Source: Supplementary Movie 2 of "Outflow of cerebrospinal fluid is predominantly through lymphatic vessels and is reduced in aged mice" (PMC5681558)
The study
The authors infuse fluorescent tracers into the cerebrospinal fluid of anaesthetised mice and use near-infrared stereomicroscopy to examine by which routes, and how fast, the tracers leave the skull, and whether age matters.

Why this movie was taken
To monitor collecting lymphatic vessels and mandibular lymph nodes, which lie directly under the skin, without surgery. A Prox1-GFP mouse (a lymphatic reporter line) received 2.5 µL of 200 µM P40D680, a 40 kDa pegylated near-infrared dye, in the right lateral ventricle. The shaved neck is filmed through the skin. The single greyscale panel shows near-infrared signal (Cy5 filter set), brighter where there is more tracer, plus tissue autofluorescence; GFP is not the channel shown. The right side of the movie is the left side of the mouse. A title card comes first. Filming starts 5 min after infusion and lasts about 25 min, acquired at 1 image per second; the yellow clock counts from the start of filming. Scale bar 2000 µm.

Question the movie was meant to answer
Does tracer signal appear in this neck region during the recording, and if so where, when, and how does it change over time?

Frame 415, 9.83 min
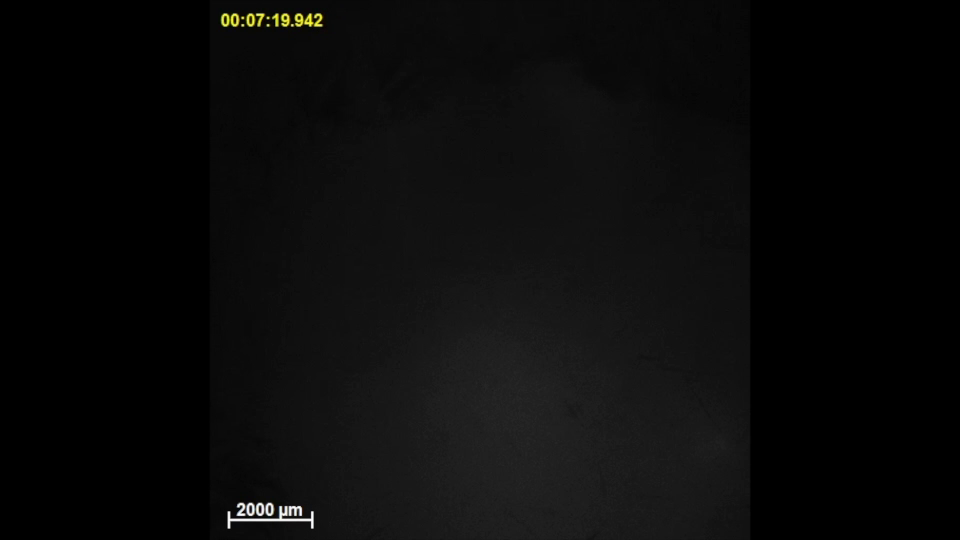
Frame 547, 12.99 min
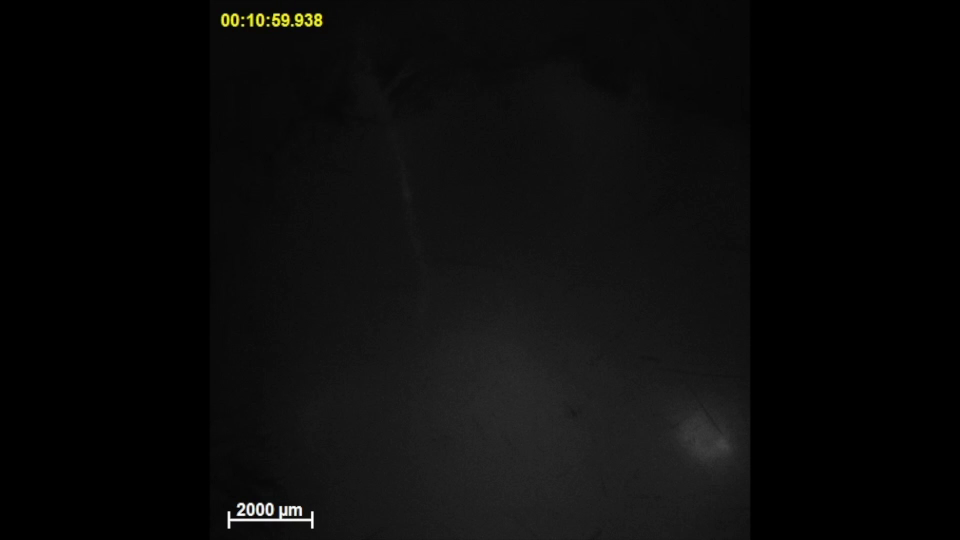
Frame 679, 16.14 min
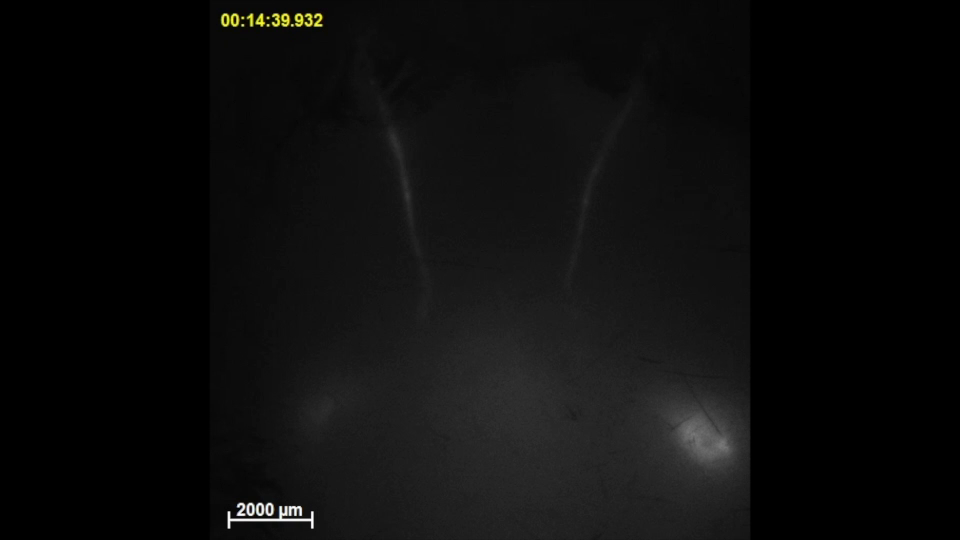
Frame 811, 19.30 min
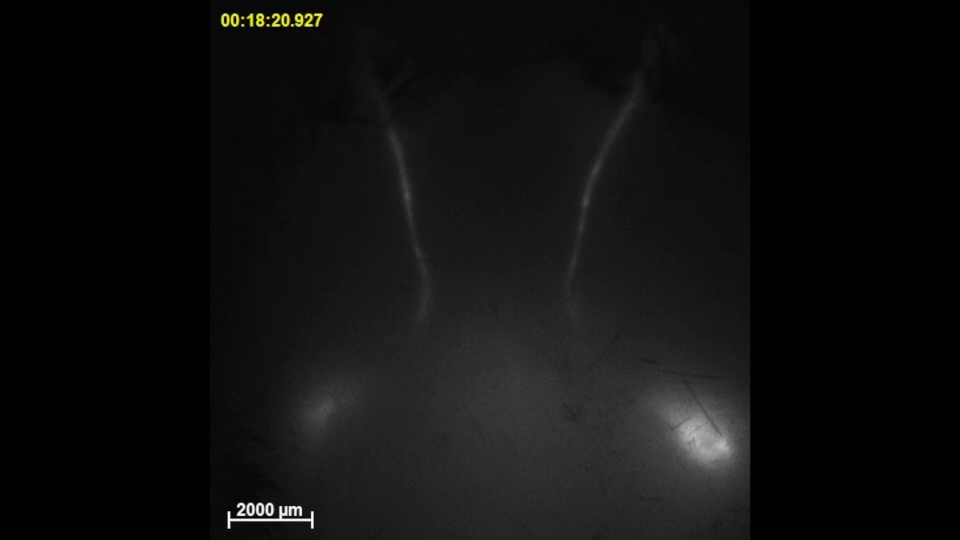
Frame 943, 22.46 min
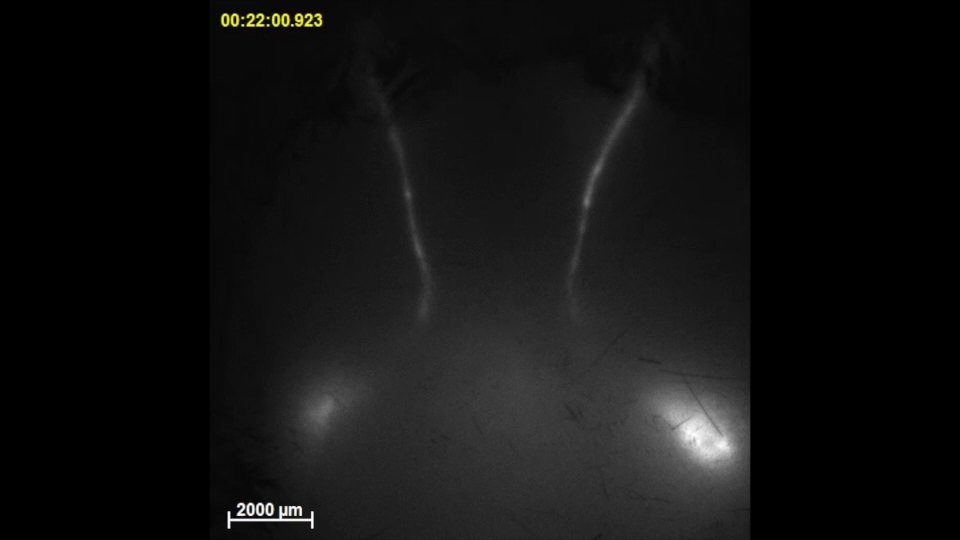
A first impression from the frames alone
A broad midline glow rises before any node or collector appears. Frames: the midline glow starts to strengthen at about 4 min on the clock, before the left patch separates at about 6 min, while snoutward and lateral skin stays flat. It keeps rising to about twice its start. Inference: the early part cannot be scattered light from nodes that are still dark, so a deep source is likely: CSF beneath the brainstem, or deep lymphatics near the nasopharynx and deep cervical nodes. If the source is lymphatic, a deep route would be delivering before the superficial one. Depth blur prevents a choice, and later node scatter adds to the signal.

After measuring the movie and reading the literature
Faint midline throat glow precedes node filling
In the one mouse filmed, a faint blurred glow along the midline of the throat brightened about two to two and a half minutes before the first neck lymph node lit up after dye was put into the brain fluid; the dye probably lies in some deeper structure, but which one was not tested.

What is missing comes first. There is one neck movie from one mouse, no uninfused neck, and no depth section, so the cause of the glow is untested.

The observation holds in that movie. Over the first four minutes 15 of 15 midline tiles brighten beyond the snoutward mean plus three SD; 0 of 40 lateral tiles do, nor any of the 102 snoutward tiles that define the null. The midline gains 1 grey at 3.7 min on the clock, the left node at 5.9 min, and the collectors at 8.2 and 11.7 min. The order holds when thresholds are set by noise or by fraction of final rise, although the lower midline ROI leads the left node only narrowly at the strictest noise levels. Two details need correcting: the rise is already under way before 4 min, and 68-82% of the final gain follows the nodes rather than the early source.

Simple artefacts fit poorly. Snoutward skin fades; lateral pixels of equal starting brightness gain half as much; and the measured drift predicts a small change, of the wrong sign at the main ROI. The infused leg in Movie 1 fades early, but it is a different site. I put deep tracer at about 83%.

Its identity is open. Cisternal and upper cervical CSF is my first choice (about 40%): ventral cisterns are bright at 10 min, and MRI after lateral ventricle infusion shows cisterns filling first. Two measurements go against it. The 2.3-3.9 mm width suggests a source only 1.5-3 mm deep in a simple model, and intracranial light in Movie 3 falls from 10 min, whereas the node-corrected midline stays up until about 20 min on the clock. Pharyngeal lymphatics (about 28%), bright at 60 min in Fig. 4a, fit the width better. The first reader's inference of a deep source is thus supported, but delivery by a deep lymphatic route is not shown.

The paper already concludes that a deep route delivers early. Fig. 5c contains the glow at 30 min, unlabelled. Fig. 7 gives two more mice at 30 min: a faint dome in the aged mouse and no separate midline peak in the young one; single late frames do not test the order. The nearest paper opened, PMC8855808, has the same order with real anatomy. What remains is a modest precursor signal of a known kind, in one mouse. Neck sections at 9-11 min after infusion, with an uninfused control movie, would settle it.

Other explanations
1. Pharyngeal or nasopharyngeal lymphatics and tracer-laden mucosa (about 28%). For: bright pharynx and collectors in Fig. 4a; suits the narrow width. Against: that image is at 60 min, and MRI puts the nasopharynx later than the cisterns. Untested here.

2. Deep cervical nodes and trunks (about 9%). For: tracer in these nodes at 10 min in all mice (n = 5). Against: they are paired; the glow is one peak, though blur could merge two.

3. Tracer in the airway or swallowed (about 6%). Midline and shallow; no direct evidence.

4. Non-tracer cause: illumination, display, focus, tissue change (about 17%, not excludable without an uninfused neck). Against: 0 of 142 snoutward and lateral tiles rise comparably; at equal baseline (24-26 grey) midline pixels gain 1.87 and lateral 0.90; the measured throat drift of 2-2.5 px predicts only -0.23 to +0.10 grey against a midline gain of over 1 by 4 min. Movie 1, infused but on the leg, fades early; it is a different site and so only a partial control.

5. Scatter from superficial nodes: not the early part (nodes dark, peak at midline), but most of the final rise.

6. Blood: mean arrival is 25.3 min after infusion, too late for the onset.

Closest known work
Nearest: PMC8855808 (opened by passages). MRI after slow lateral ventricle infusion in mice: basal cisterns first, then nasal cavity, nasopharynx, deep and superficial nodes. Same deep-before-superficial order with true anatomy; method and infusion rate differ. What is left as new is only that a ventral through-skin glow is recorded before the superficial nodes, in one mouse, with its source unidentified.

PMC5681558 (source, opened): early deep route inferred from node-before-vessel order; lateral intracranial shine-through plotted. Ventral midline course not found.

PMC10808075 (opened by passages): nasopharyngeal plexus as hub to deep cervical nodes; tracer above the basisphenoid at 60 min after intracisternal infusion.

PMC6338719 (opened by passages): same tracer and infusion; cisterns and nodes measured post mortem at 15-90 min.

PMC3879644 (opened by passages): through-skin ventral neck imaging from 20 min; nodes, no early precursor in passages read.

PMC7706057 (opened by passages): live dorsal NIR imaging; ventral brain surface stronger post mortem.

PMC13748756 (opened by passages): in vivo optical imaging; nasal efflux to superficial nodes.

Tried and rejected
First ROI coordinates used the wrong scale; discarded. NMF gave an early midline component, but components swap after 15 min, so its late course is not used. Depth from width assumes a point source, homogeneous tissue and even illumination; kept as a soft limit that counts against my first choice. Node regression coefficients change sign with the window, so only a 68-82% range is given. Drift was measured and its predicted effect computed: too small, and negative at the main ROI. No repeated frames or abrupt jumps.

